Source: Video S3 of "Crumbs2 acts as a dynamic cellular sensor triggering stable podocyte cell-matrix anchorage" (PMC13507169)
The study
The authors express the membrane protein CRB2, CRB3A or mutants in AB8/13 cells, an immortalised human podocyte line that does not itself express CRB2, and examine protein mobility, cell contacts, forces and migration.

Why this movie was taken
It belongs to a set of co-cultures (CRB2, CRB3A, or the control CRB3ΔICD) accompanying the analysis of how cells become arranged in a dish. Cells expressing full-length CRB2 fused to GFP (GFP in the extracellular part) are mixed with cells expressing only intracellular mCherry. Live confocal imaging. Both panels show the same field. Left: CRB2-GFP green, mCherry red. Right: CRB2-GFP in the Fire colour table (brightness reports GFP intensity), mCherry in grey. A green rectangle in the right panel is an annotation added by the authors. The printed clock runs from 00:00 to 15:40 h, about 10 min per frame. Scale bar 20 µm.

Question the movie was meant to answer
How do CRB2-GFP cells behave over hours among mCherry cells, how do they relate to one another, and where is the CRB2-GFP signal?

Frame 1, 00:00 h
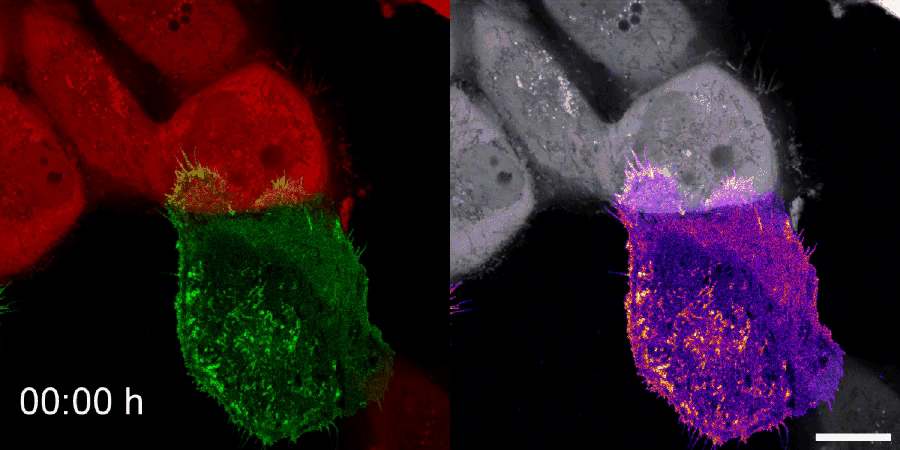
Podocytes are the kidney's filtration epithelial cells, and they depend on specialised junctions between interdigitating foot processes. CRB2 is a Crumbs transmembrane protein with a large extracellular region and a short cytoplasmic tail that binds polarity proteins. In other tissues, Crumbs extracellular domains are thought to bind one another across cell borders. AB8/13 cells lack their own CRB2, so the mixture tests what CRB2 adds: the expressing cells can meet each other, with CRB2 on both sides, or meet mCherry neighbours that have none. Cytosolic mCherry simply marks those neighbours' bodies.

At the start, one large CRB2-GFP cell, possibly with a second pressed along its flank, is in contact with mCherry cells. CRB2 outlines the cell surface and its fine filopodia, and also forms bright patches across the cell body, which could be membrane clusters or trafficking vesicles; one optical plane cannot separate them. Two filopodia-fringed lobes overlap the adjoining mCherry cell, so the CRB2 cell is probably extending lamellae under or over it. No continuous CRB2 line marks that mixed border, as expected if the neighbour offers no CRB2 partner. GFP-bearing filopodia at the field's far edge suggest another CRB2 cell nearby, not yet in contact.

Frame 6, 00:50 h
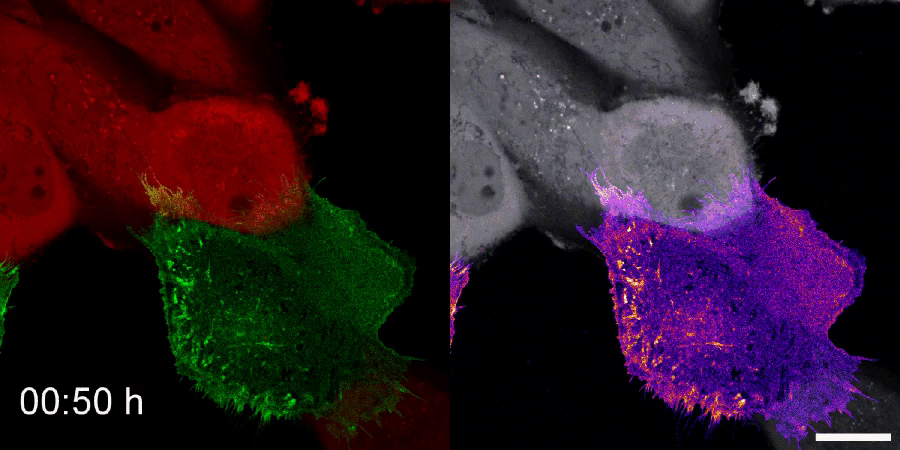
The CRB2 cell is actively spreading, and it shifts its protrusions around its edge while staying attached to its mCherry neighbour. Over the first 20 min its two overlapping lobes merge into a band along the mixed border; the band then shrinks toward one end and regrows at the other, so this contact is continually remodelled. From about 30 min a broad lamella advances onto free substrate from the flank, and by 50 min the lobe over the lower mCherry cell has fanned out too. Actin polymerisation probably drives both.

CRB2 is fairly even across the new lamella, while bright patches have thinned centrally and now lie mostly along the opposite and lower margins; redistribution or a small focus change could explain this. The flank's smooth expansion favours a lamella of one cell over a second cell, without settling it. Another CRB2 cell has edged into view and briefly overlapped a different mCherry cell, but the two CRB2 cells have not met.

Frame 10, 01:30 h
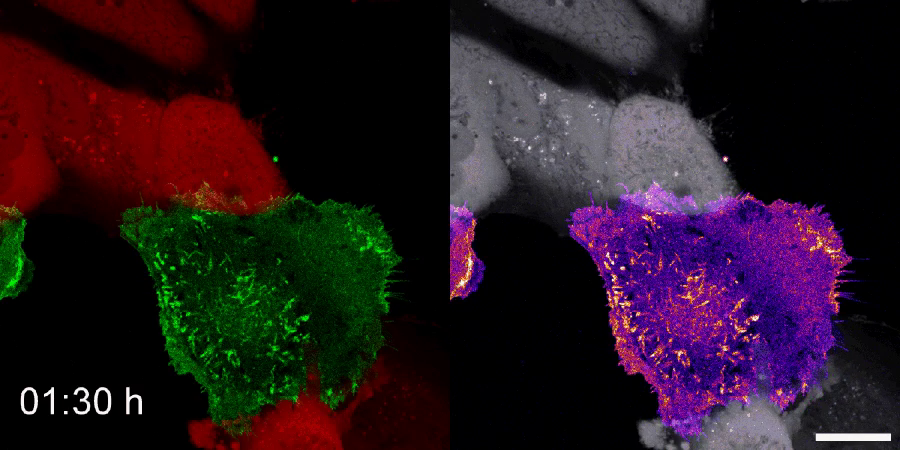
The CRB2 cell has switched from spreading to retracting on its free flank, a protrusion-retraction cycle rather than steady migration. The lamella advances until 01:10, then pulls back sharply within 10 min, trailing straight thin fibres, probably retraction fibres still stuck to the substrate. CRB2 brightens at the withdrawn edge, most likely because membrane folds and piles up there; actomyosin contraction is a plausible driver.

The upper mCherry neighbour is probably entering mitosis. Its nucleus stands out until about 01:10 but no longer does by 01:30, as expected if the nuclear envelope breaks down and mCherry evens out, and the cell body narrows. The CRB2 overlap on it shrinks to a short central fringe, still without a continuous junctional line.

Over the CRB2 cell's body, CRB2 now appears in many short, curved rods. That shape favours surface folds or microvilli-like ridges over round vesicles, though elongated trafficking carriers remain possible.

Below, a bright, lobed mCherry cell pushes in from 01:10 and by 01:30 sits in a notch in the CRB2 cell's margin, with CRB2 lobes on either side. The second CRB2 cell extends further into view, but the two remain apart.

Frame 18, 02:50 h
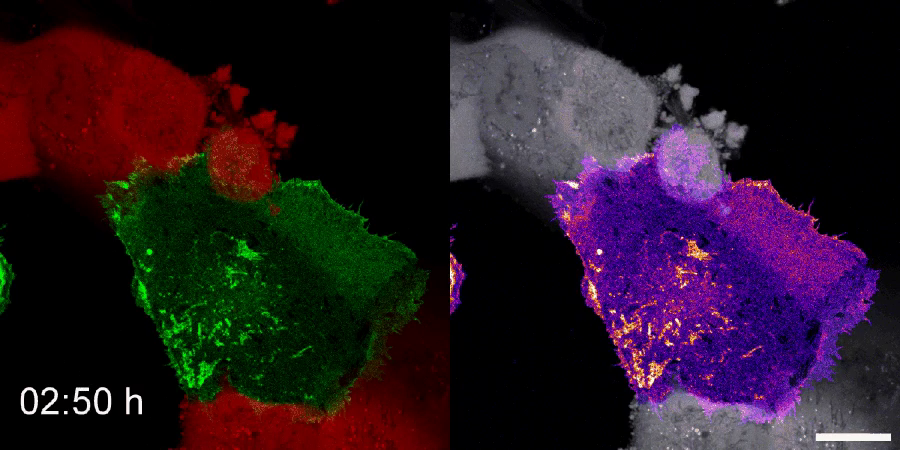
The CRB2 cell has begun a second protrusion cycle on its free flank, while its upper mCherry neighbour divides. The flank is still retracted at 01:40, with long fibres trailing. By 02:00 it ruffles, and by 02:20 a broad, smooth lamella has advanced, its edge roughening afterwards. At 02:10 a bright CRB2 line runs just behind a thin rim, most likely a membrane fold or ruffle.

With its nuclear outline gone, the mCherry neighbour shows a dark central bar at 01:50–02:10, probably a metaphase plate whose packed chromosomes exclude mCherry. At 02:20 it splits abruptly into two bodies, the smaller one shrunken and studded with small blebs. By 02:40 larger bright lumps lie along the edges, probably blebs or ruffles of division and early respreading, and CRB2 membrane overlaps the smaller body. No DNA label proves it, but this order makes division nearly certain, and nothing suggests that CRB2 contact injured the cell.

Below, the notch flattens into a straight mixed border with a narrow CRB2 overlap. CRB2 rods thin to fine puncta, then gather by 02:40 into coarse, branched clusters. The second CRB2 cell has largely withdrawn from view without making contact.

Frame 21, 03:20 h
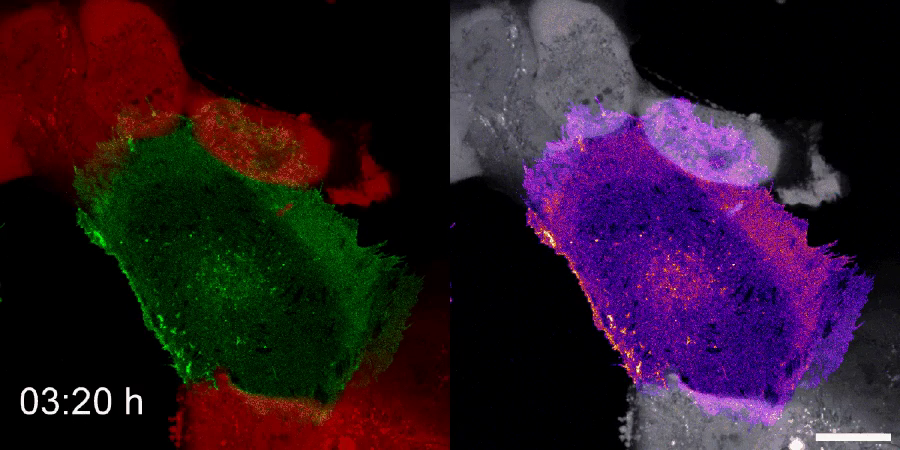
The CRB2 cell is now pushing mainly toward its upper mCherry neighbours, the two daughters of the recent division, as they respread side by side. The smaller daughter enlarges from 03:00, then stretches into an elongated cell with a leading sheet by 03:20; the larger one flattens next to it and shows dark, nucleolus-like spots by 03:20, so its nucleus has probably re-formed. The bright lumps along their edges move outward as the cells spread, which fits thick ruffles at the front of lamellae too thin to show much mCherry.

CRB2 membrane follows this expansion, covering most of the smaller daughter's body with a ragged, filopodial front, while another lobe advances over its sister. Overlap with mCherry cells rises from roughly a tenth to a sixth of the CRB2 cell's area. Sliding beneath or over them is likely, still without a continuous junctional CRB2 line. The free flank becomes notched and spiky, so its spreading has stalled or partly reversed.

The coarse central clusters disperse into puncta by 03:00 and fade further; bright CRB2 then persists mostly along the opposite, narrowing free margin. Unfolding of surface ridges could explain this, as could endocytosis. The second CRB2 cell is essentially out of view.

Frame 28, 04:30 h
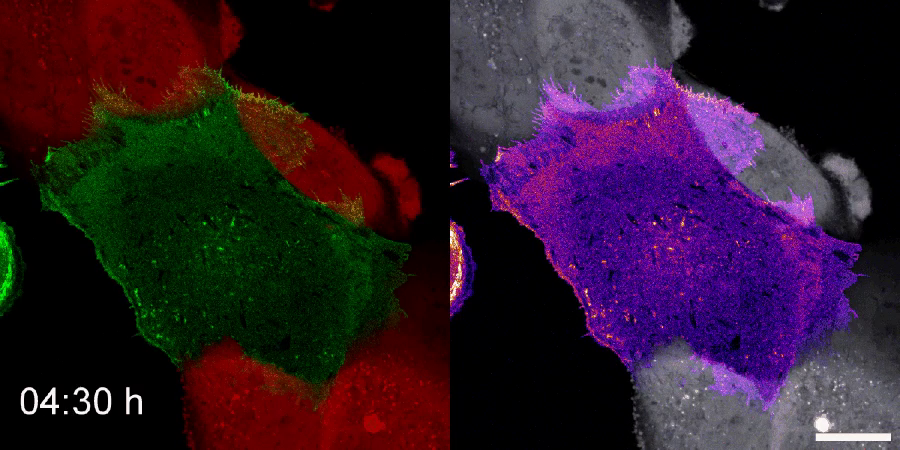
The CRB2 cell keeps probing its mCherry neighbours in cycles without settling into a stable contact. Its sheet covers most of the upper neighbour's body by 03:40, with bright CRB2 along the front, probably a ruffle. By 04:00 it has collapsed to a fringe with long, straight fibres, then regrows as two separate lobes. Such rapid turnover suggests weak adhesion at this mixed border, which still lacks a lasting CRB2 line.

From below, a mCherry finger wedges into the CRB2 margin at 03:40 and the notch widens. By 04:00 coarse, branched CRB2 clusters lie beside it and mostly disperse by 04:30, which fits membrane folding during local retraction, though internalised membrane is possible.

Dark slits across the cell may be focal adhesions, where tight substrate apposition could exclude CRB2's bulky extracellular part; that would place the optical slice near the ventral membrane.

The second CRB2 cell reappears, rounded and bright, as a new corner of the first extends toward it. A narrow gap still separates them.

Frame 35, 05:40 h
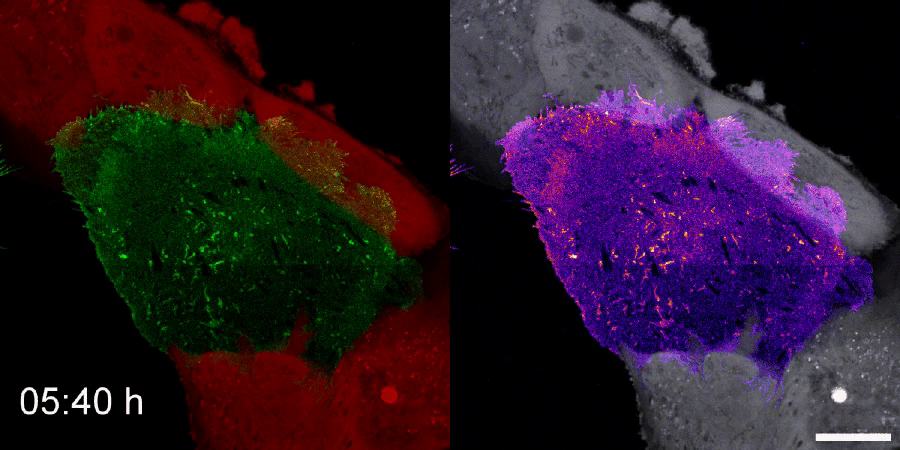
The CRB2 cell is being hemmed in by its mCherry neighbours, while its only potential CRB2 partner comes and goes without touching it. The second CRB2 cell reaches furthest into view at 04:40, withdraws to spikes by 04:50, returns briefly at 05:10, then withdraws again. Meanwhile the corner that reached toward it pulls back into a blunt margin.

Above, the elongated mCherry daughter lengthens along the shared border. CRB2 lobes keep turning over on it: the smaller one disappears by 05:00, then a rounded lobe regrows by 05:20 and nearly joins the larger. The free-flank lamella extends until about 05:00, then shrinks to a small lobe squeezed between mCherry cells. From 05:30, mCherry fingers indent the lower margin.

CRB2 clusters nearly vanish by 05:20. CRB2 and mCherry both dim by about 15% from 04:30 to 05:20, so part of this fading is probably imaging. By 05:30, however, curved rods are back across the cell while its diffuse CRB2 signal is still low, so their return is real. Because the rods return as the margins are indented, membrane folding under reduced tension seems likely, though endocytic or recycling tubules remain possible.

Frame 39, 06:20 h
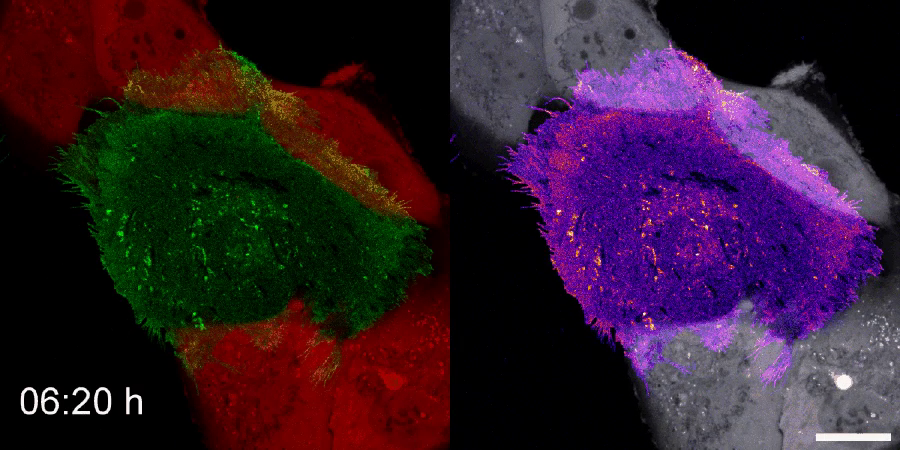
The CRB2 cell is extending further over or under its upper mCherry neighbours while losing hold at one corner. Its separate lobes on the elongated mCherry daughter shrink by 06:00, with a bright, probably folded CRB2 tuft in the notch between them, then regrow and fuse into one band. A second lobe, emerging at 06:00 over that cell's sister, swells until its tip reaches free substrate beyond the mCherry cells. Only in the last frame does a faint CRB2 line trace part of the band's base, perhaps a membrane bend rather than a junction. Meanwhile a third upper mCherry cell parts from the CRB2 cell's corner, opening a gap beside a spiky margin.

The elongated daughter pushes out a thin, dim sheet tipped by a bright ruffle. It resembles the lumps that edged both daughters after their division, which supports reading those as ruffles too.

Branched CRB2 clusters at 05:50 and 06:00 each vanish within 10 min, favouring transient surface folds. By 06:20, puncta surround a rounded region, probably the nucleus, so trafficking vesicles remain possible too.

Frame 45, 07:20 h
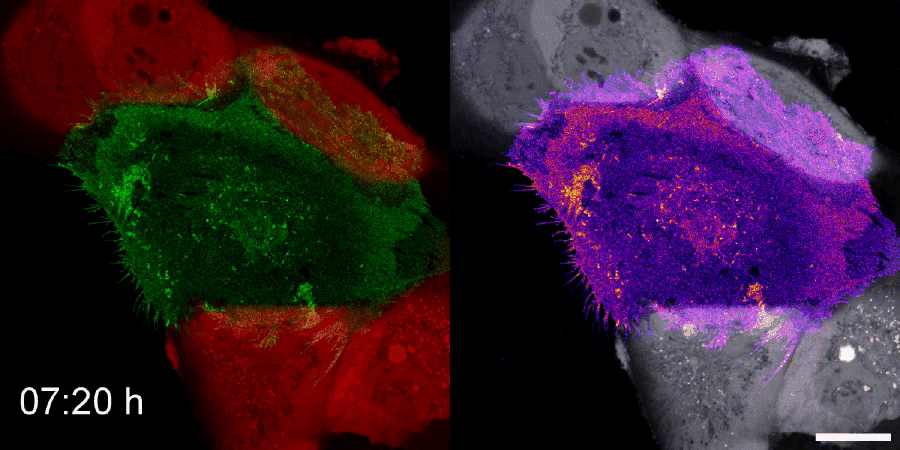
The CRB2 cell is widening its hold on the elongated mCherry neighbour and re-anchoring its free flank. The overlapping band splits again by 07:00: one part broadens across most of the elongated cell, while the other keeps turning over on its sister and shrinks to a fringe with a bright, probably folded tuft between them. Overlap now makes up about a quarter of the CRB2 cell's area, yet brings no lasting CRB2 line. At the corner beside the third mCherry cell, a thin CRB2 lamella fills the earlier gap by 06:30.

The CRB2 line noted at the band's base did not last. A darker strip lies there from 06:50, which supports a membrane bend or height change over a junction.

The free flank advances from 06:40 and now bears dark radial slits, probably new focal adhesions anchoring the lamella. Below, the mCherry finger withdraws and the border straightens. Coarse CRB2 clusters appear there and near the opposite margin between 07:10 and 07:20, again fast enough for surface folding, though endocytosis is not excluded. The two CRB2 cells do not meet.

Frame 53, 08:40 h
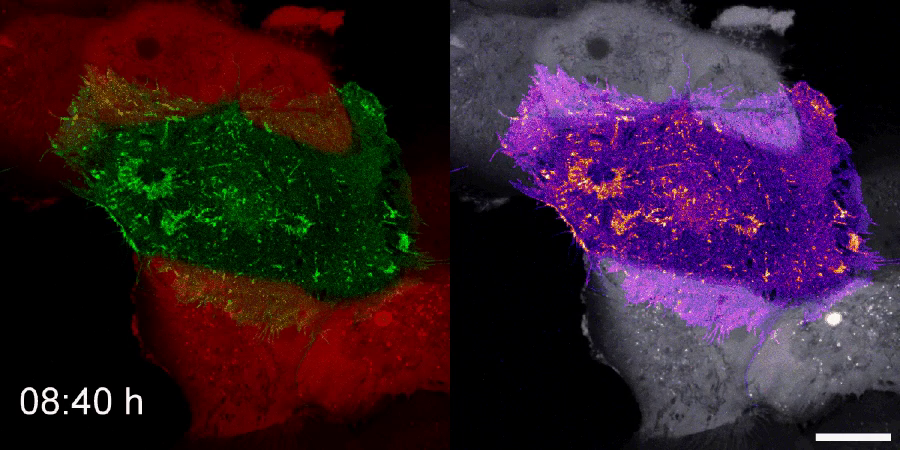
The CRB2 cell is drawing in its free flank and shifting its protrusions to other contacts, while its surface enters a longer-lasting clustered state. From 07:50 to 08:30 the flank narrows. The elongated mCherry neighbour shortens too, trailing dark fibres by 08:30, and the CRB2 overlap on it shrinks. By 08:40 a CRB2 lobe has curled around the neighbour's end onto vacated substrate, while broad overlaps grow over the other upper neighbour and the lower one. The cell therefore redistributes its spreading rather than simply contracting.

CRB2 rods, sparse at 07:30, multiply into branched clusters by 08:10. Individual clusters remain short-lived: a large flank patch seen at 08:30 is gone by 08:40. The clustered state persists even as overlaps regrow, so slack membrane alone explains it less well; active ruffling or endocytic tubules may contribute. A ring around a dark centre at 08:40 could be a circular dorsal ruffle or vacuole-associated membrane.

Streaks at the upper border still form no continuous CRB2 junction.

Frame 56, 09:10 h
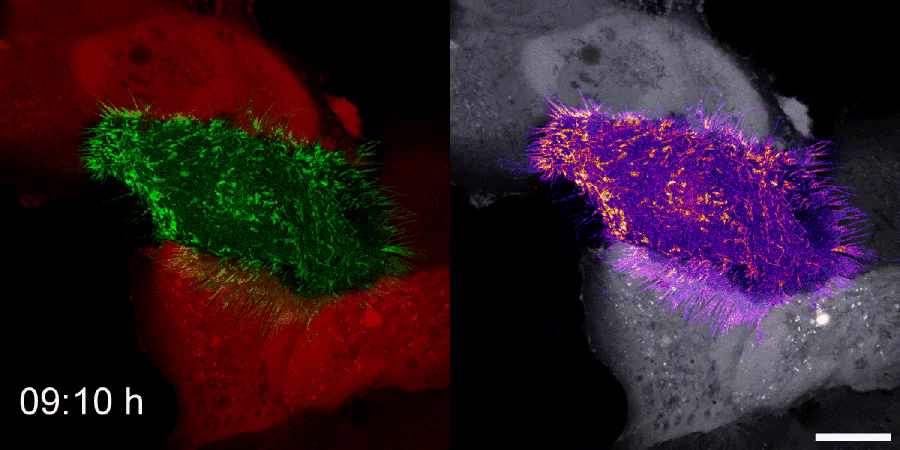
The CRB2 cell has switched from redistributing its protrusions to contracting along nearly its whole edge. It is still broadly spread at 08:50. By 09:00 its left free margin turns spiky and the lobe curled around the upper neighbour's end collapses to a bright tuft. By 09:10 the right flank has drawn in too, the upper overlap is reduced to a fringe, and the lower overlap has become radial fibres; the cell has lost about 30% of its spread area in 20 min. These long, straight processes are probably retraction fibres still attached to substrate or neighbours. The mCherry cells do not shrink with it, so the trigger is probably internal, such as a surge in actomyosin contractility; early mitotic rounding is possible but unproven.

CRB2 rods become denser, from about 6% to 8% of the cell, and some align near the retracting right flank. Because the area falls by a similar proportion, crowding of existing rods could account for most of this. The retraction is compatible with membrane folding but does not show many new folds, and endocytic tubules remain possible. The CRB2 ring is gone by 08:50, which favours a circular ruffle over a lasting vacuole. The upper border still has no continuous CRB2 line.

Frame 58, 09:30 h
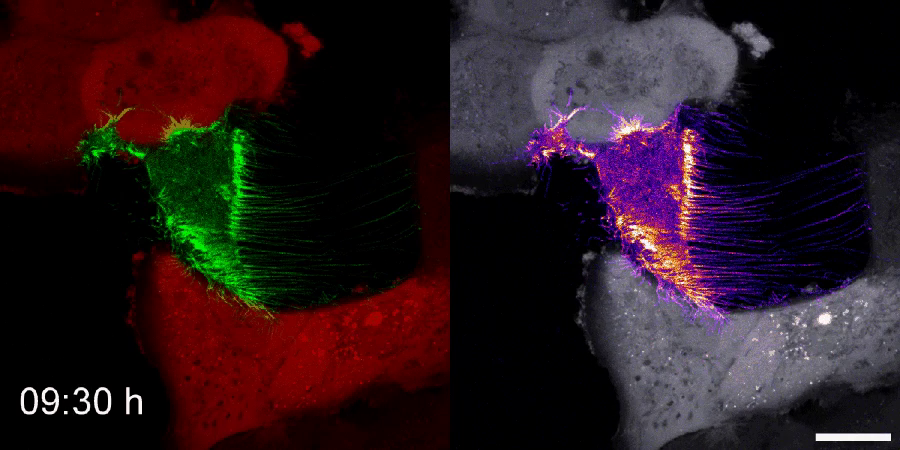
The CRB2 cell's contraction ends in an abrupt collapse of its right flank. At 09:20 it is narrowing and its left corner is thinning. Within the next 10 min the flank recoils by roughly 25–40 µm, leaving long CRB2-bearing retraction fibres that reach its former borders with the right and lower mCherry cells. This speed suggests that contractile tension overcame substrate adhesion, so anchors failed together. The new straight edge spans between corners still held at the upper and lower neighbours, while a thin neck leads to a tuft on the upper-left cell. Some mixed contacts therefore resist pulling, which qualifies the earlier weak-adhesion reading. The cell is still angular, but drawing in on many retraction fibres is how mitotic cells round up (PMC7614879). Interphase cells that lose adhesion can round similarly (PMC10165398), so this stage does not decide between them.

CRB2 piles up along the retracted edge and lower margin, while central rods disappear. Folding is probably now concentrated at the margins, although thickening could have lifted central folds out of the slice.

The upper mCherry neighbour also shortens by 09:30, so the contraction is no longer confined to the CRB2 cell; mechanical coupling is possible.

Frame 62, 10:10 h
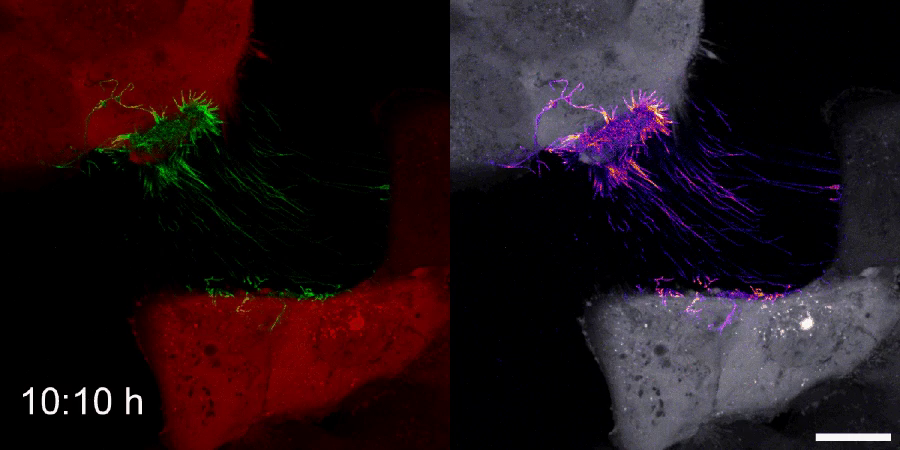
The CRB2 cell has torn loose from its lower contact and snapped back onto its upper mCherry neighbours. Until 09:50 it narrows with bright, probably folded CRB2 along both flanks, while taut fibres still fan out to the lower and right cells and its upper-left neck thins away. Within the next 10 min its lower end recoils by roughly 30 µm, and by 10:10 only a small elongated CRB2 patch remains in the slice.

CRB2-bearing remnants stay on the borders of the lower and right cells, and a branched remnant persists on the upper-left cell. Some fibres therefore probably broke along their length while their end attachments held, so those anchors, to neighbours or substrate, outlasted the membrane tethers.

mCherry cytoplasm appears beside the patch from 09:50 and then beneath it, so the upper neighbour is probably sliding under or over the shrinking cell. Fibres still in focus argue against major focus loss, but the body may have rounded up above the slice. Mitotic rounding is now a strong possibility; partial detachment would look similar.

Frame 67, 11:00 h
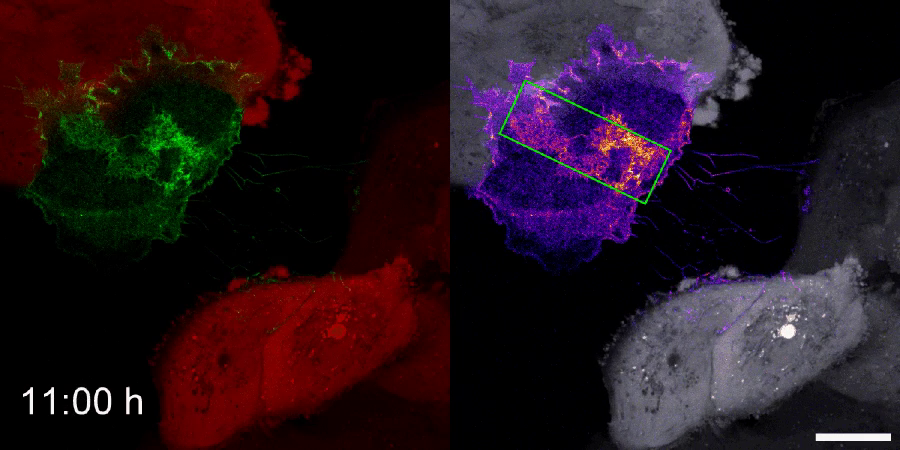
The CRB2 cell has almost certainly divided, and its daughters now form the movie's first visible CRB2-to-CRB2 contact. Two separate bodies appear at 10:20, round up side by side by 10:30, then respread quickly and meet by 10:40. No DNA label confirms mitosis, but contraction onto retraction fibres, a small footprint and then two respreading bodies follow the expected order, and the mCherry neighbour went through a comparable split and respreading earlier. Retraction fibres still reach toward the old borders while thinning out, and both daughters extend over or under the upper mCherry neighbours.

CRB2 concentrates where the daughters meet, the zone the authors box. A bright, crooked line about 20 µm long at 10:40 becomes a branched band by 10:50 and a broad, meshlike zone about 40 µm long by 11:00, while mixed borders carry only patchy tufts. This suggests that CRB2 on both sides traps it there, perhaps by extracellular binding in trans. The breadth implies overlapping or interdigitating membranes, though; stacked folds and residual cytokinetic membrane could also raise the signal.

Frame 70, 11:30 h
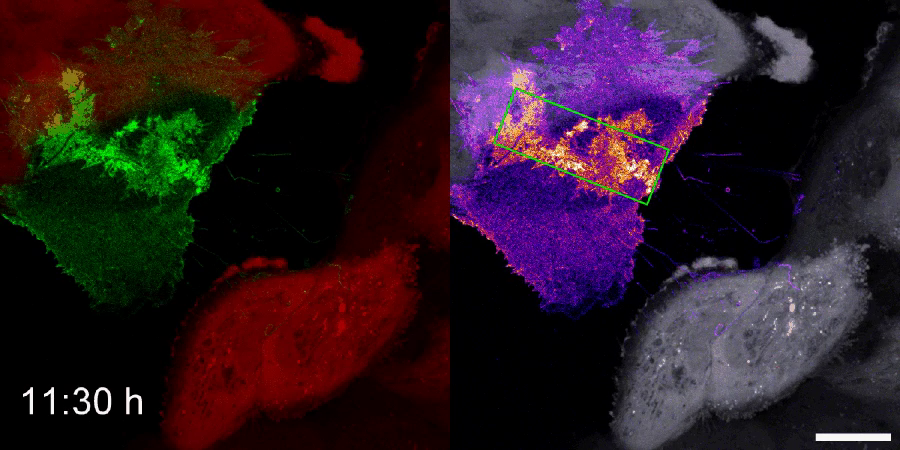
The two daughters are consolidating their shared contact while spreading apart on their outer sides. CRB2, uneven across this zone at 11:00, fills in from 11:10 and by 11:20 forms a nearly continuous bright band from the free edge to an arm overlying the upper-left mCherry cell. It strengthens further by 11:30, while its gaps and fingers keep rearranging, so the contact is stable as a whole but locally dynamic.

The band has now persisted for about 50 min, whereas most earlier clusters vanished within 10–20 min. It brightens as the daughters flatten, which weakens slack folds or leftover cytokinetic membrane as main causes. Where the upper daughter spreads broadly over mCherry cells, CRB2 stays dim, but only one of those overlapping cells carries CRB2, so some brightening at the daughters' overlap is expected. The bright band nevertheless reaches about three times the cell-body signal, more than simple doubling of two CRB2-bearing cells predicts. Trans binding that traps CRB2 between interdigitating membranes fits best, though tighter membrane packing, continued delivery or retention by cytoplasmic partners could contribute.

The lower daughter advances onto free substrate, probably by actin-driven spreading, as old retraction fibres fade and break up.

